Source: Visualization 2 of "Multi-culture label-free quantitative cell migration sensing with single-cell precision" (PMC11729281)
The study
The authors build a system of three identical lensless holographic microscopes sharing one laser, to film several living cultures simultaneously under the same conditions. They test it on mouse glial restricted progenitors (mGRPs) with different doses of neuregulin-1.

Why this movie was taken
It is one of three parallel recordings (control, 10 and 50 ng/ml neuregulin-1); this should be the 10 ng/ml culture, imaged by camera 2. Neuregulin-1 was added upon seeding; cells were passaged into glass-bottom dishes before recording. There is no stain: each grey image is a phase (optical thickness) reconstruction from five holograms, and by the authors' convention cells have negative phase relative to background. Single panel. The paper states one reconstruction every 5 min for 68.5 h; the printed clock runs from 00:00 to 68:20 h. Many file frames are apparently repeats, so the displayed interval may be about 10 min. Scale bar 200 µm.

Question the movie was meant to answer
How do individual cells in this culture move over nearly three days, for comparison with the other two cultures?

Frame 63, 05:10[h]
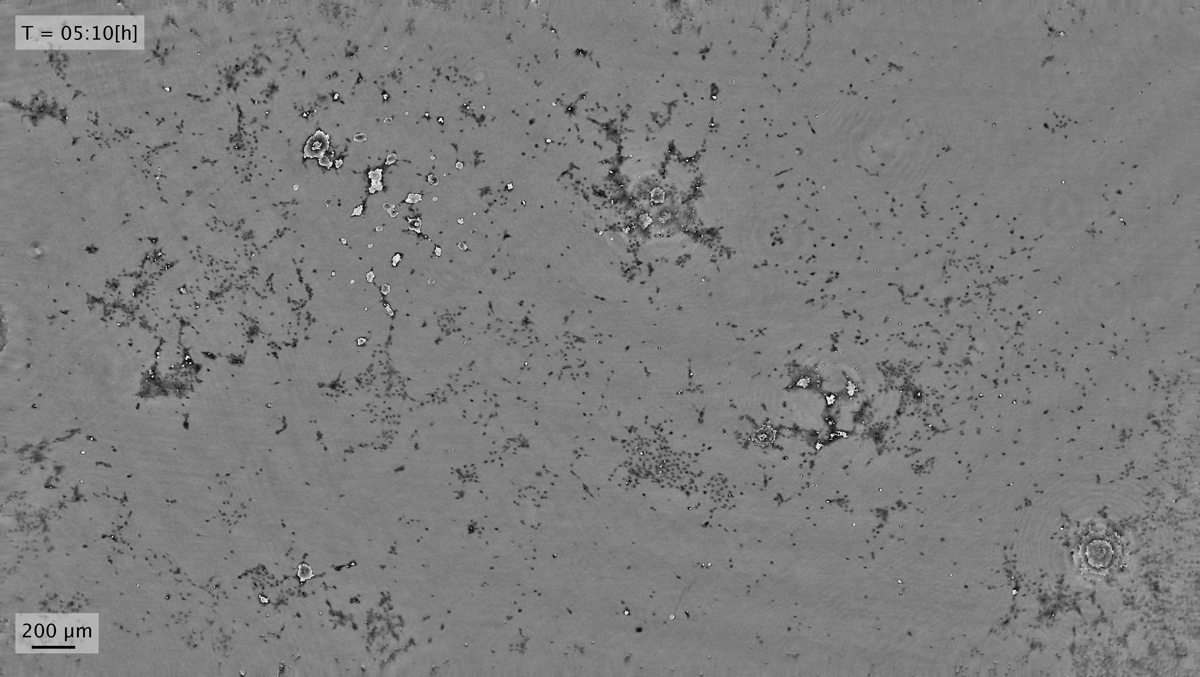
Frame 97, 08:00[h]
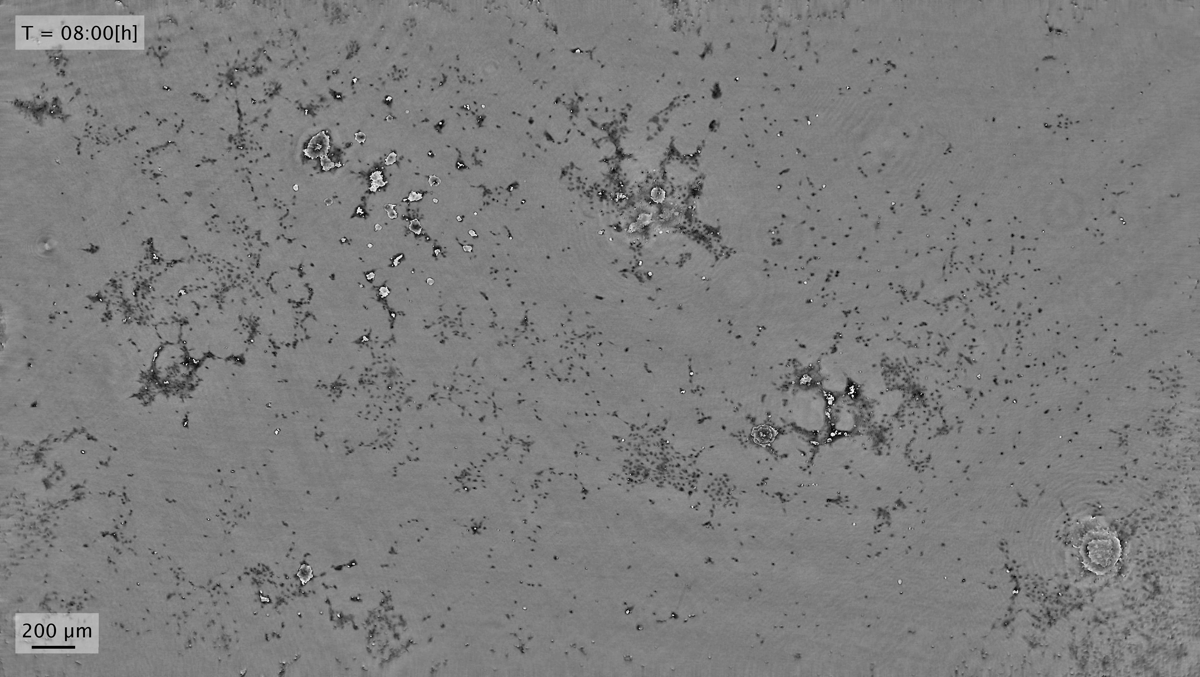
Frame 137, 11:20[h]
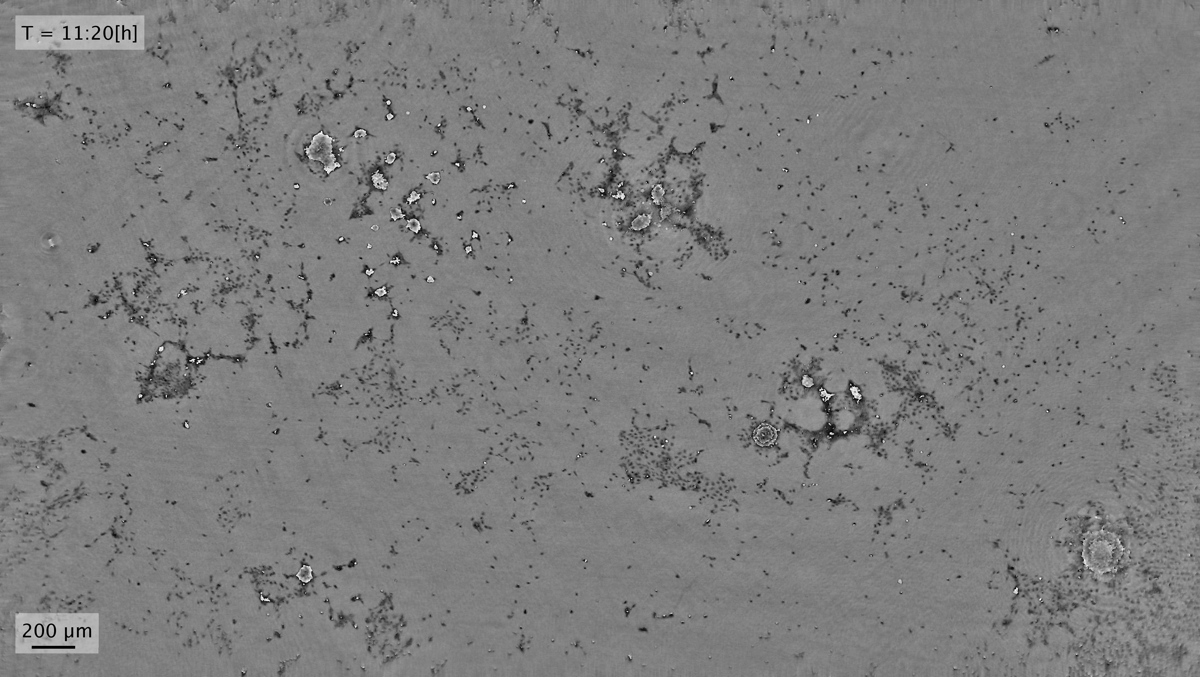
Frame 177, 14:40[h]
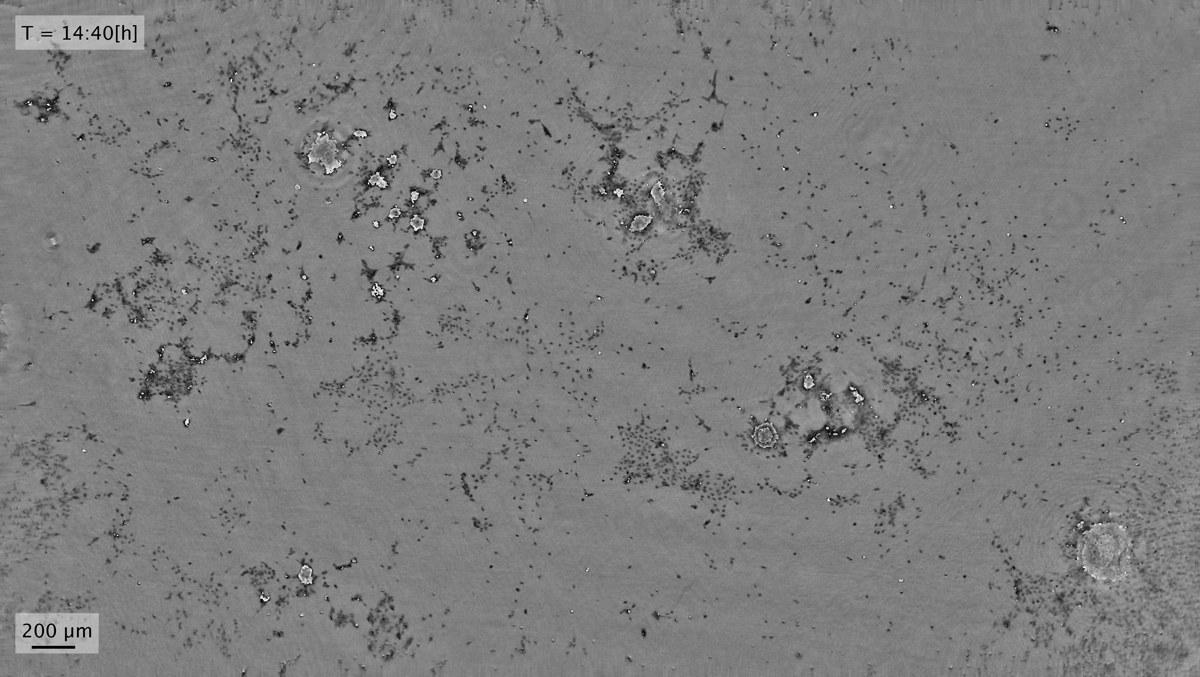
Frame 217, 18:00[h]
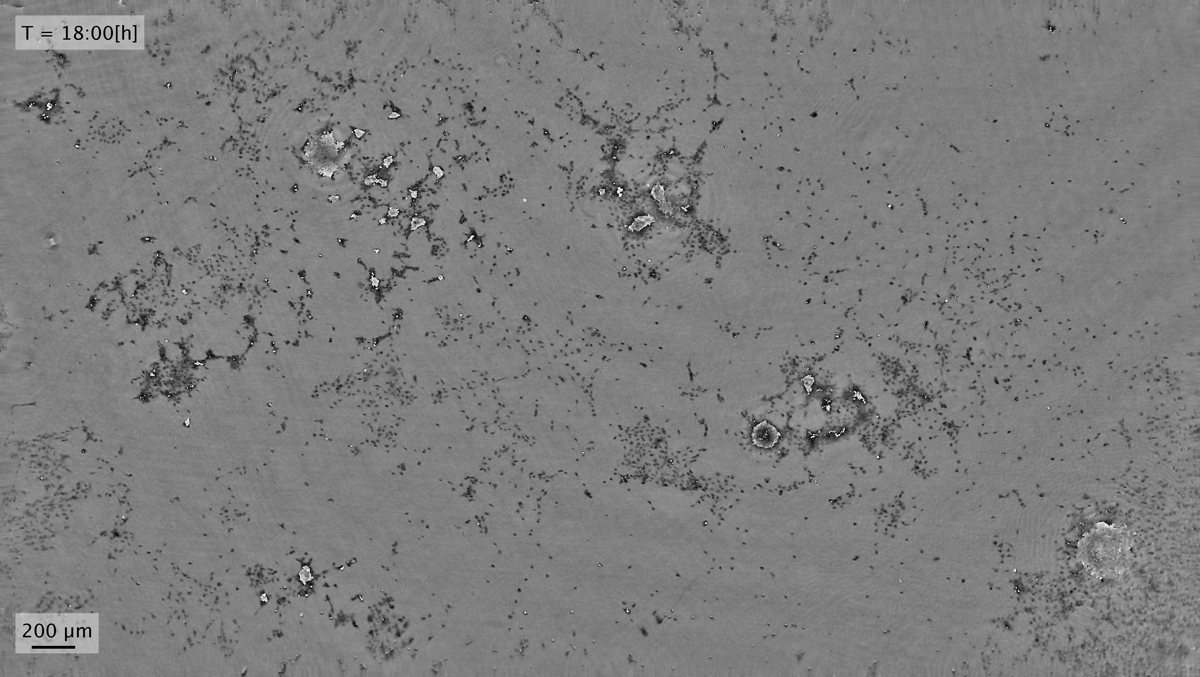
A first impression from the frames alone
Three large bodies share a shape sequence: nested-ring mound, broad plateau, mottled patch, granular cells, then a re-formed core. Seen: the lower-right body starts with nested rings. The upper-left one gains rings by about frame 47. The right-central one appears as a ringed disc around frames 188-211, where no such body stood before. Each then widens and loses inner contours; the right-central body grows from about 130 to 195 µm by frame 251. Each goes mottled or granular around frames 251-305 and later regains a sharp core. Starts are many hours apart, yet the order is the same. Inference: rounded spheroids may form, slump and re-contract. A less expected alternative is a lifted or fluid-containing dome that inflates and collapses, since the right-central disc is unusually smooth and round. Wrapped phase alone cannot tell a solid mound from a hollow one.

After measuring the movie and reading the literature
Three cell mounds fade together, then return
In one culture of mouse glial progenitor cells, three large cell mounds lost most of the phase contours that mark their thickness at about the same time, 22 hours in, and regained them within several hours, for a reason that this movie cannot show.

What cannot be tested comes first. These frames give wrapped, reduced phase only, so thickness, dry mass and any cavity remain unmeasured: unwrapping failed and refocusing without amplitude was inconclusive.

The first reader saw three large bodies in a glial progenitor culture share a shape sequence. The rings are phase wraps, roughly contour lines of optical thickness. In 3 of 3 bodies the contours fade and return: crossings per ray fall from 2-3 (1.5-2 in the lower-right body) to about 0.5-0.8 and recover to 2.5-3.5. The low point lies at frames 257-265, about 22 h, in all three at every threshold and radius tried. Isolated cells kept their contrast while the contours faded, which argues against general focus loss. The regain remains after blurring the later frames to the earlier sharpness.

Parts of the reading fail. The right-central body is a ringed mound from frame 1. Its 'growth' is partly a smooth outer circle appearing around a fading inner contour. The lower-right body re-forms three-pointed. The falls are staggered by hours, but the lower-right timing depends on the radius used.

I first took the regain as part of a culture-wide compaction, and the tests did not support this. Wrapped pixels over the field nearly double, yet isolated cells also become deeper, and a blur of under half a pixel removes most of the rise. A measure insensitive to sharpness stays flat or falls. Outside the bodies only 74 of 170 blocks rise in the expected window, and only 36 dip at the low point. Sharper reconstruction and thicker cells cannot be separated here. Single-cell numbers around the bodies rise and fall, but so do they across the field, so they do not prove exchange with the mounds.

In the other movies, the control body spreads late and an NRG50 sheet gathers into a ringed mound; neither shows the cycle. The second links contours to gathering cells.

The best reading, for these three bodies only, is spreading followed by partial re-gathering (about 0.6). A fluid-filled dome stays possible for the right-central body; its rim may equally be an optical halo. The common cue, if any, is unknown.

The paper does not follow the mounds. Spreading neural spheres are known, so this is at most a new case of a known kind; what is left is the return at the same site in one dish.

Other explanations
1. Fluid-filled or lifted dome in RC (0.15). For: smooth rim about 200 µm across, pale structureless crescents, bright rim dots. Against: UL and LR are irregular; no cavity seen. Not excluded.

2. Optical halo or unresolved wraps around a tall body: 0.35 for RC's rim and plateau, 0.15 for the whole cycle. For: diffraction rings around several thick bodies; lost contours could mean fringes too fine to resolve as well as flattening. Against: contours fade gradually and outlines change. Refocusing f259 over ±200 µm was inconclusive without amplitude.

3. Sharper or higher-contrast reconstruction after about f270: likely contributes (0.6) to the field-wide wrap rise. For: matched blur or gain change removes much of it; low-pass measure flat. It cannot explain the body trough, nor all of the regain. Cells becoming thicker would give the same depth change, so the two are not separable here.

4. Independent timing in each body (0.2). Against: coincident troughs in 3 of 3. For: different half-falls, and the shared regain may be partly rival 3.

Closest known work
Nearest opened: PMC8340405 (passages), neural stem cell spheres attach within hours and spread on laminin and other surfaces at 3-7 days. Same: spreading with cells leaving the edge. Left as new: apparent return of contours in the same adherent mounds without a passage, in 3 bodies of one dish.

PMC5325344 (passages): glioma cells switch reversibly between layer and spheres. Differs: needs medium change and passage.

PMC12590526 (passages): floating ovarian cancer spheroids with a proven fluid cavity collapse and recover over hours. Differs: suspended, lumen shown.

PMC3367915 (abstract only): neural stem cells adhere to each other in an optical trap. Differs: no mounds.

PMC12442610 (abstract only): breast cancer spheroids spread by active wetting. Differs: no return.

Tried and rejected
Culture-wide compaction, my first reading: dropped after the blur, gain and low-pass tests and block counts. Phase unwrapping: failed. Refocus: inconclusive. Largest-blob fraction: too noisy. Elongation as a rounding test: only 1.44 to 1.40 over f271-361. Body texture agrees with a trough, but UL's comes earlier, at f201. A check ran out of memory and was redone; the first crop was misplaced.

